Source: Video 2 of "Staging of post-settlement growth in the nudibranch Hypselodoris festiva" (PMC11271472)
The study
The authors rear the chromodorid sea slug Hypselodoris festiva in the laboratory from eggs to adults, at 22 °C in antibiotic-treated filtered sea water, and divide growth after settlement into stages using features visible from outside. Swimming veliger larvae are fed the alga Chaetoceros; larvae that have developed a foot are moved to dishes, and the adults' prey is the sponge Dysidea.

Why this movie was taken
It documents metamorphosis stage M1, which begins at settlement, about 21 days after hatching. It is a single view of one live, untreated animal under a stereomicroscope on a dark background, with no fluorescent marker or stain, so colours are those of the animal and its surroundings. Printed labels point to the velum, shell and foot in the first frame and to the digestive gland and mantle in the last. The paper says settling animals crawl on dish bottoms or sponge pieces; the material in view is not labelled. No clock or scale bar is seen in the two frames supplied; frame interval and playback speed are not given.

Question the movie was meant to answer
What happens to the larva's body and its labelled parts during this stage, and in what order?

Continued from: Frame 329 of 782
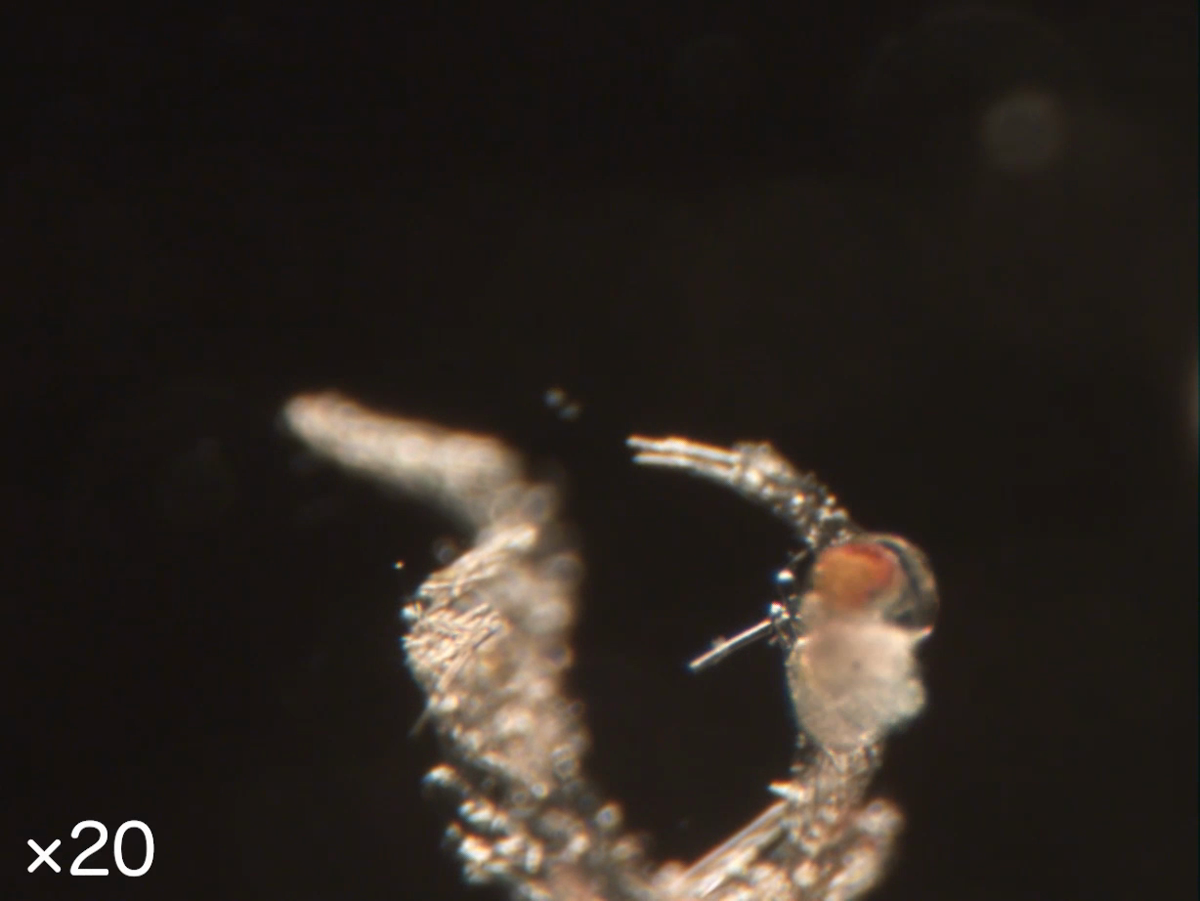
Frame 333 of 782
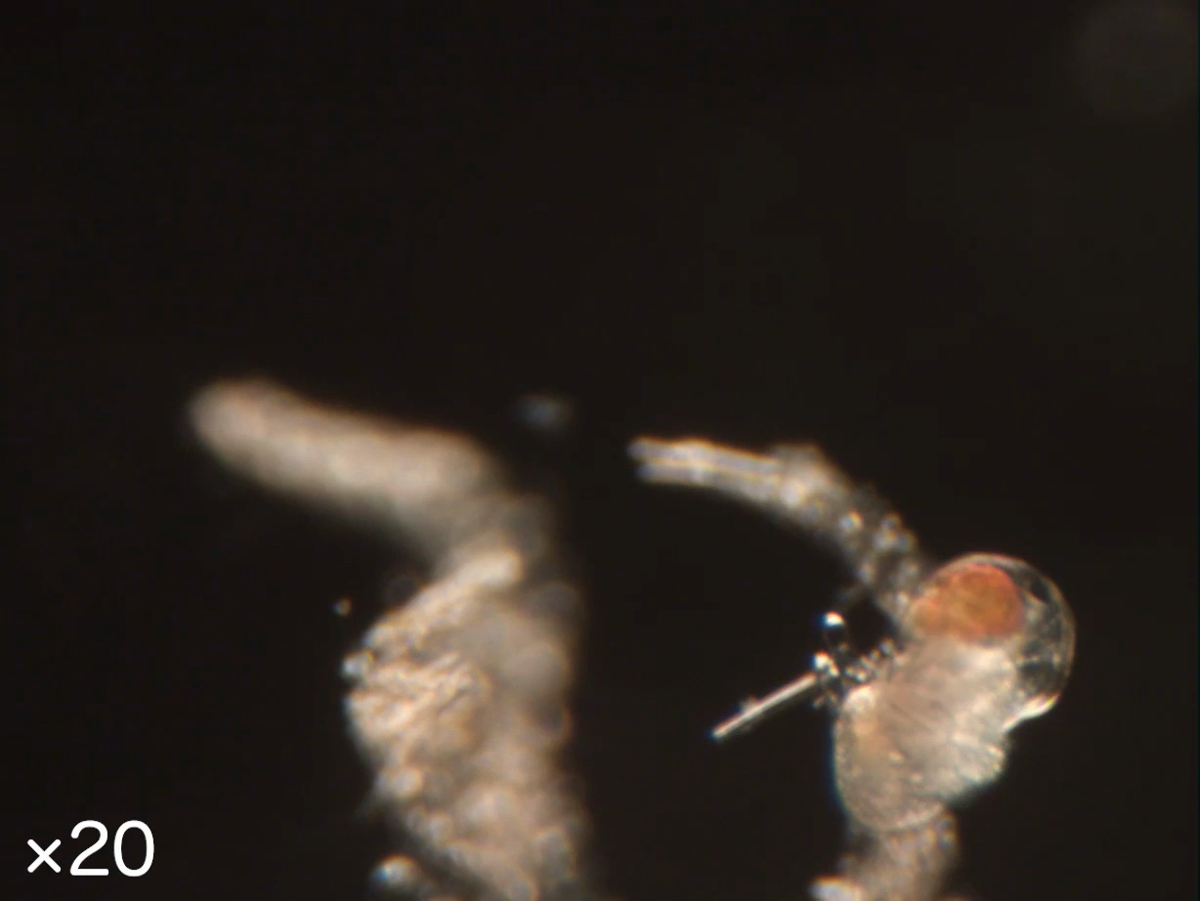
The animal bends its body while still carrying the shell, and the space between its viscera and the shell wall persists. The shell leans outward from the strand and the pale body below it kinks. Fine folds now cross its flank; body-wall muscle shortening against the gripping foot probably makes some of them, but the closer, refocused view may simply reveal folds that were there before. The animal's greater size comes from that closer view, not growth.

Sharper focus on the shell shows the digestive gland packed to one side and a clear space on the other, crossed by thin bright lines. These may be mantle or retractor-muscle strands still tethering body to shell, or merely ridges and reflections on the shell wall. If they are tethers, detachment is incomplete, which would fit the gland remaining inside. The space looks wider than before, but the turn could explain that, so I cannot claim further withdrawal. The bright edge beside the body is probably the shell's rim, although an edge-on operculum could look similar.

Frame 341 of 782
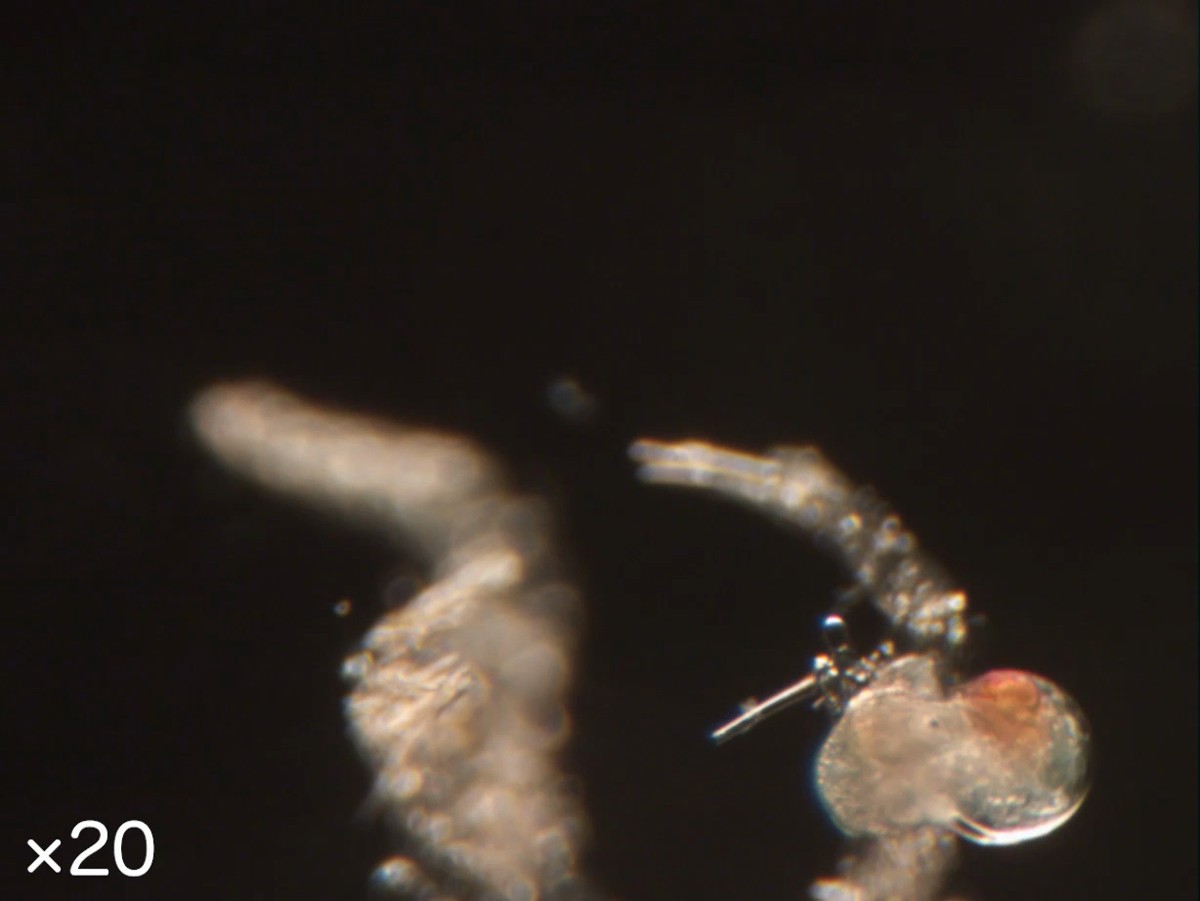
The larva swings its shell down and outward around its gripping foot, probably by contracting body-wall muscle. The swing comes in two main steps with a pause between them, as repeated contractions would give, and the body ends in a shorter, rounder form with smoother flanks. Folds that vanish this fast fit muscle relaxing and shifting load, not lasting reshaping of the body. A small dark spot in the pale tissue just outside the shell is probably the eye, brought into view by the turn.

Pale tissue now runs unbroken from the body into the shell below the digestive gland, filling much of the space that looked clear, and the thin bright lines are no longer distinct. My earlier notes therefore probably overstated how far the viscera had withdrawn, although the larva could also have pulled some tissue back in. The gland narrows toward the body but stays inside the shell, whose bright rim still encircles the soft tissue, so the shell has not been cast off.

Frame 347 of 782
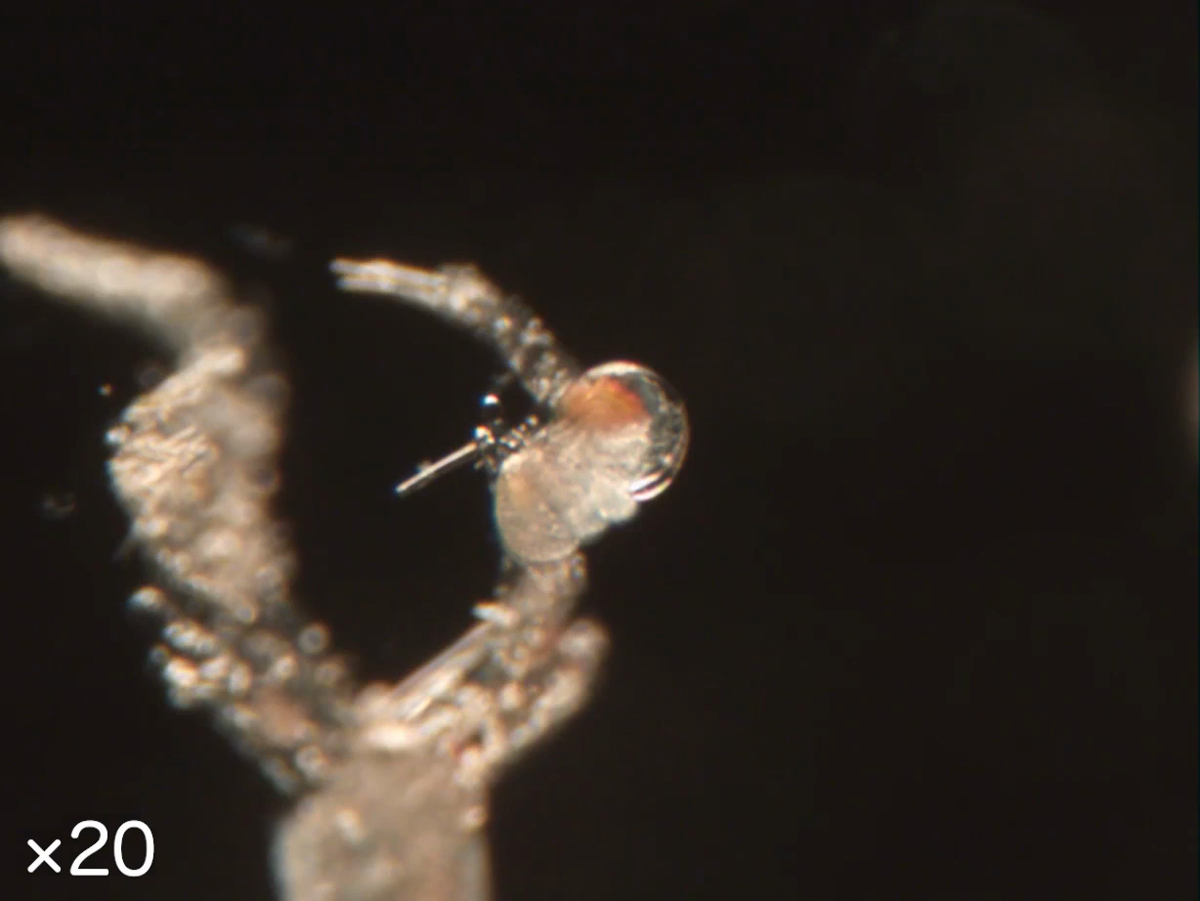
The larva pivots on its gripping foot again, and this time the shell swings back up against the strand, reversing the previous downward swing. The turn comes abruptly midway through the interval. The lower end of the body stays at the same place on the strand, so this is probably body-wall muscle bending the animal around a fixed hold, not crawling. The smaller size comes from the wider view.

With the shell turned, a clear crescent shows again along its outer wall, while the digestive gland and pale tissue sit on the opposite side. My last note therefore probably discounted the gap too heavily: the viscera do seem to have left part of the shell, although the angle governs how much shows. Pale tissue bulges past the bright rim in scalloped folds, perhaps loosened mantle edge or simply compressed body wall.

The thin rod and its beads stay fixed relative to the strand as the body turns, so they are probably debris, not the operculum. The shell still holds the gland.

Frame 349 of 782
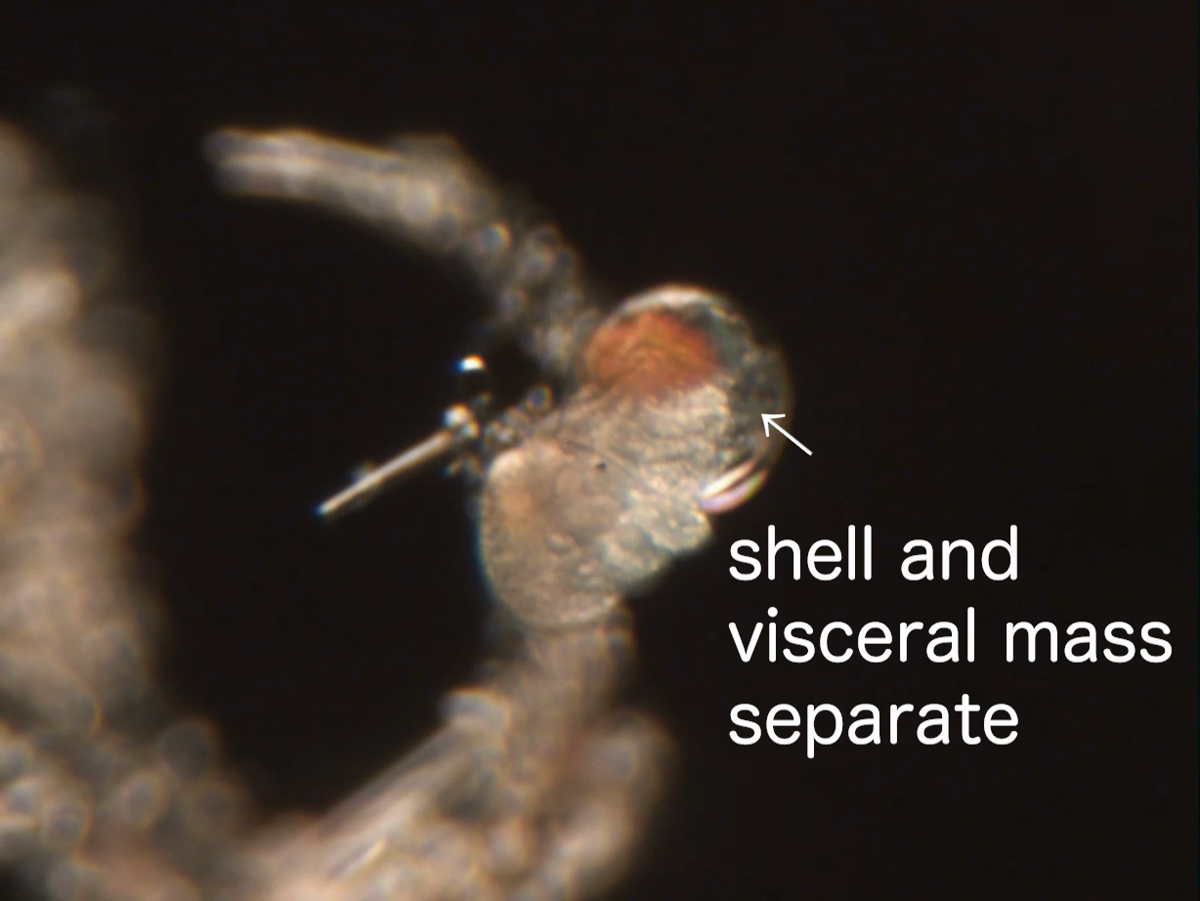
The larva's visceral mass is coming away from the shell that housed it, and the authors' label now says so directly. Their arrow marks the clear crescent along the outer shell wall, where a finely wrinkled edge of pale tissue ends well short of the shell. My notes that put this gap mostly down to viewing angle were therefore too cautious, although angle still affects how wide it looks.

In other nudibranchs, the mantle epithelium and larval retractor muscle release their hold on the shell before it is cast off. The same probably happens here, but neither attachment is resolved. Separation looks uneven: the digestive gland still sits close to the wall on the strand side, and the shell's bright rim still overlaps the body.

Posture barely changes across the cut to a closer, refocused view, so the larger size is not growth. A tiny dark spot in the exposed pale tissue is probably an eye. Separation therefore follows the start of velar loss and precedes shell release.

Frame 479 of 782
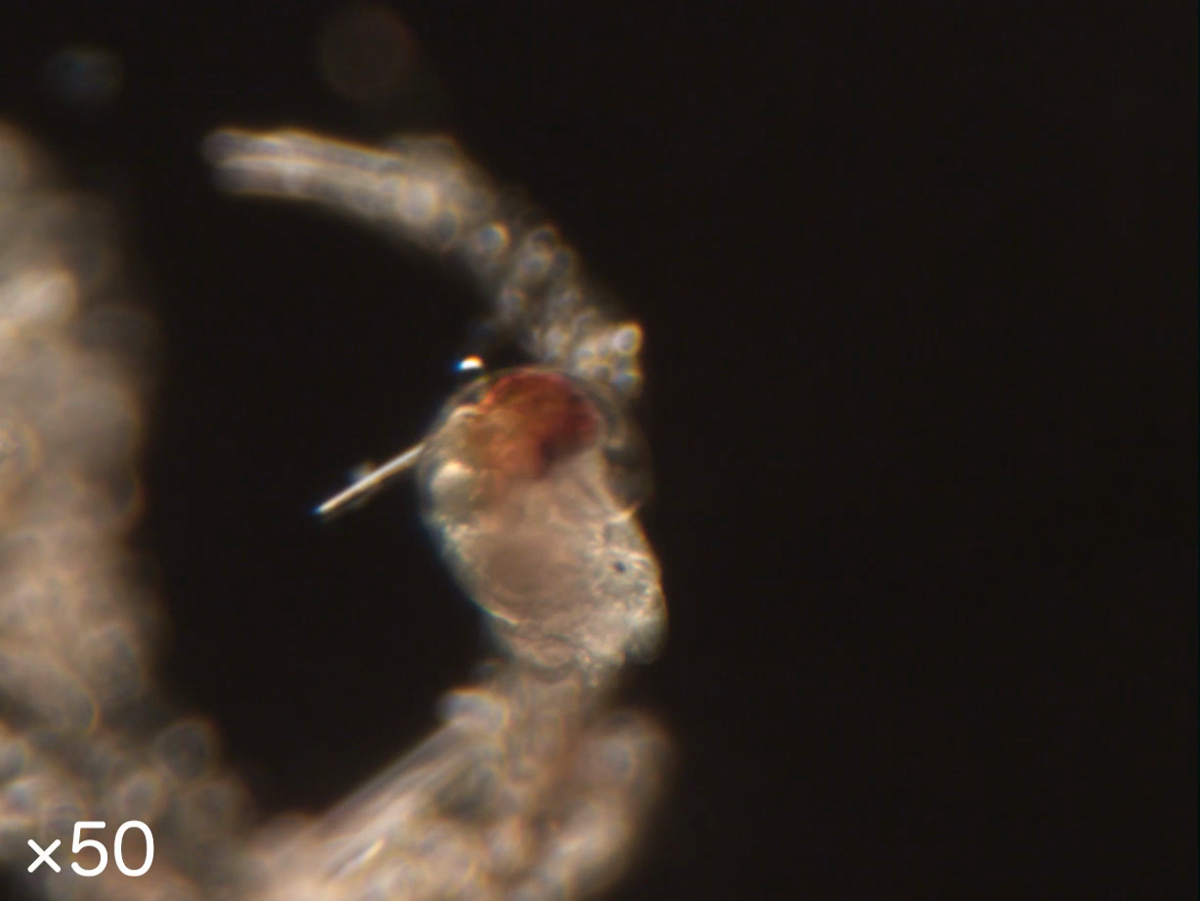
The larva now loses its operculum, while its shell still covers the digestive gland. A thin disc emerges from behind the shell on the strand side, first narrow as if seen nearly edge-on, then turns into a round plate as it drifts toward the strand tip. The authors then circle it as the detached operculum, and it is farther from the animal at the end. The break itself happens out of sight behind the shell. The rear foot epithelium holds the operculum, so that bond has probably let go, leaving a foot freed of the lid that once sealed the animal inside.

The body barely moves at first, then shortens and twists about its hold just as the disc appears, so contraction of the foot may have helped to shake it free. A small lobe with bright granules bulges beside the shell opening; it could be mantle edge or a velar remnant. An eye spot later appears on the opposite flank and could be the other eye. Clear space inside the shell becomes plainer, crossed by fine lines, and pale tissue finally tapers from the gland into a longer body. This fits viscera being drawn out, though the turn exaggerates it. Loss of the operculum therefore follows the start of visceral separation and precedes shell release.

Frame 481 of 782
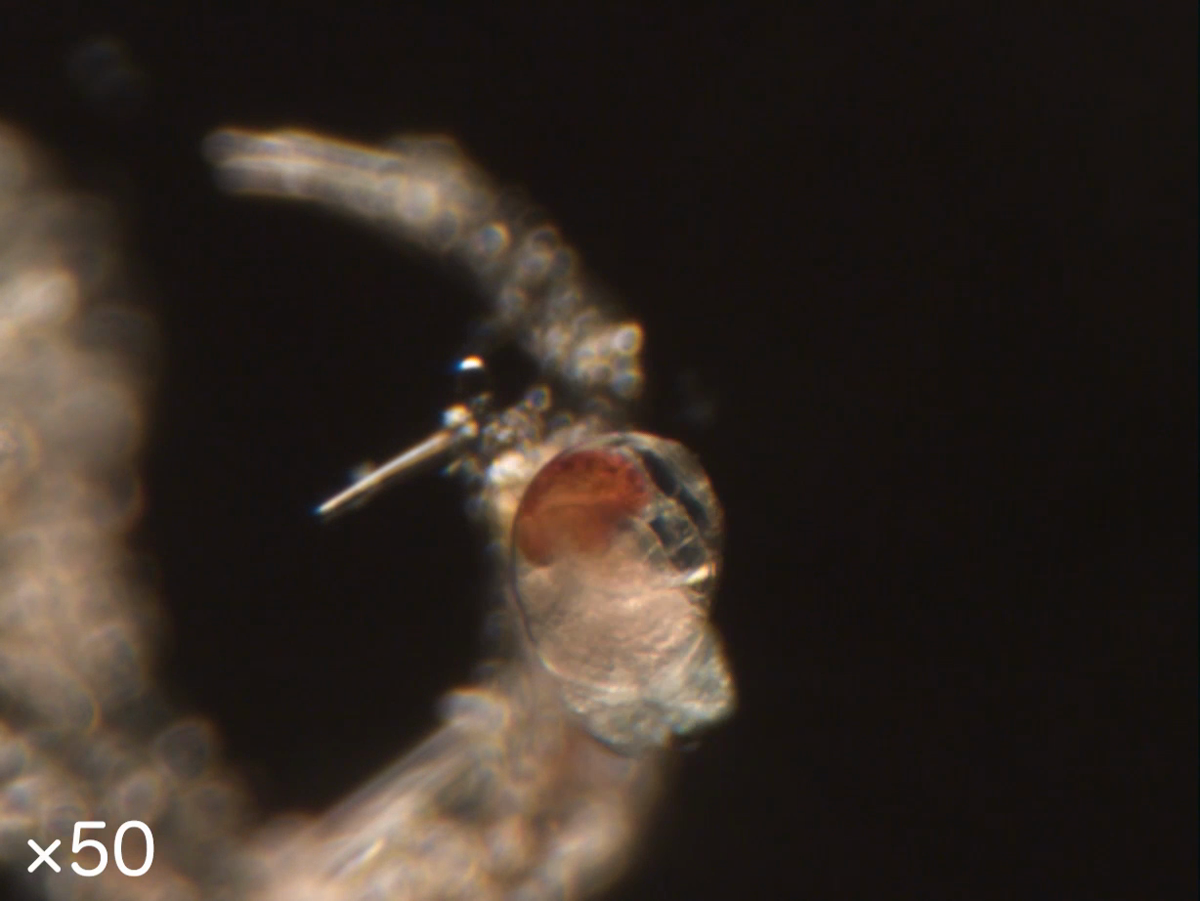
The larva turns and shifts away from the strand tip in an abrupt step, still wearing its shell with the digestive gland inside. The neighbouring strand and rod stay put, so the animal itself moved, probably by body-wall contraction and a shift of its foothold. The change takes two frames at ×50, so it could be a quick twist or hide a cut in the recording.

The new side view shows visceral separation more clearly. The gland and pale viscera press against the strand-side wall, while the outer part of the shell is clear. Fine strands cross that space and divide it into dark windows. They may be stretched mantle or muscle still tethering body to shell, although folds or shell ridges remain possible.

The thin shell margin continues well below the gland around much of the pale tissue, so my last note probably overstated how far the viscera had been drawn out. Only the folded lower end clearly bulges past the opening.

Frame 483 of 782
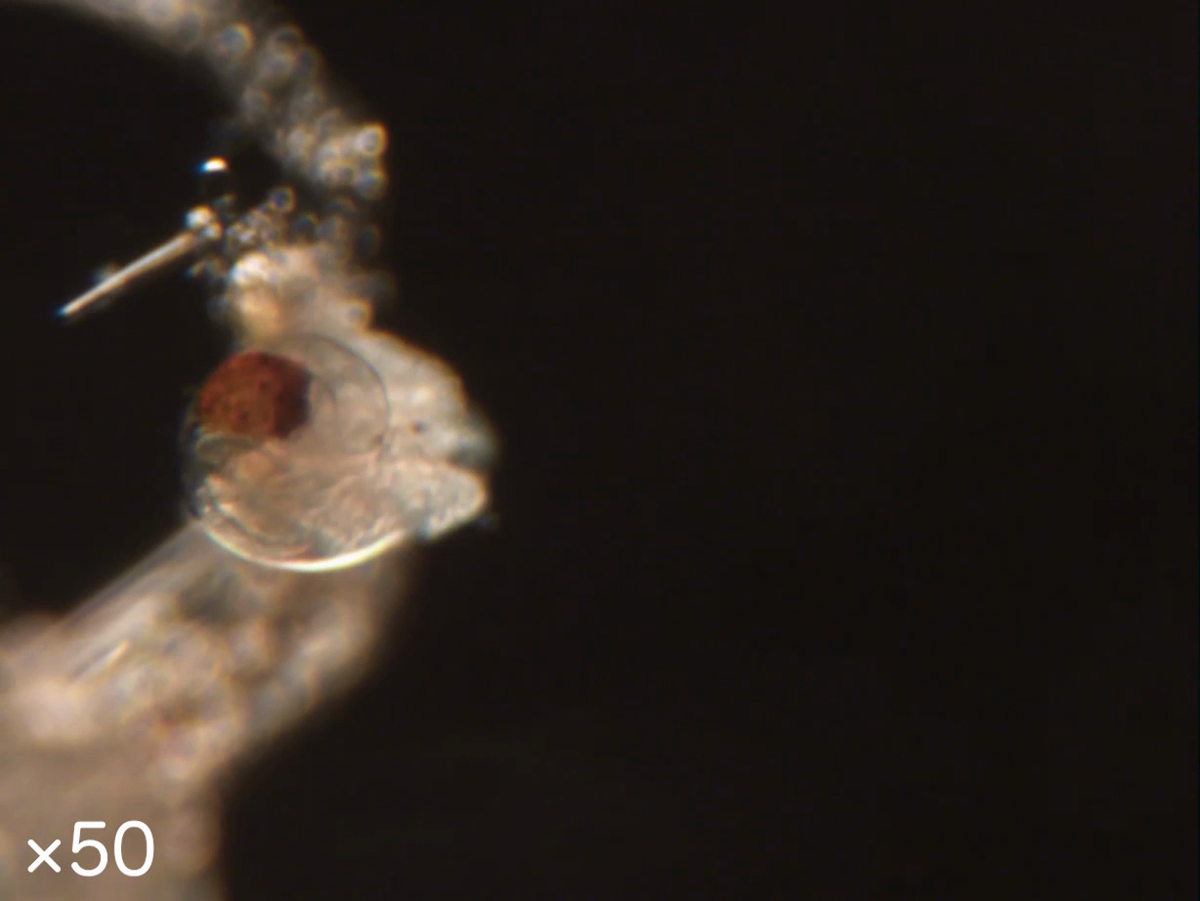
The larva swings its body around so that its front end points away from the strand, with much of its soft tissue now plainly outside the shell. The view was recentred, but the animal also moved relative to the rod, toward the strand base by about half a shell's width, so it really turned or shifted its hold, probably by body-wall contraction. At ×50, over two frames, a quick twist and a hidden cut remain hard to separate.

Two pale lobes project outward, separated by a cleft. The one bearing a dark spot, probably an eye, is likely the head; the other may be the front of the foot. My last note, which saw only the lower end clearly outside, therefore underestimated how much body was exposed.

The digestive gland looks smaller and more sharply bounded, mostly from the turn. It remains in the shell, with narrow clear spaces beneath it and along the bright shell margin. The dark windows are gone from view, so whether their strands were tethers stays open.

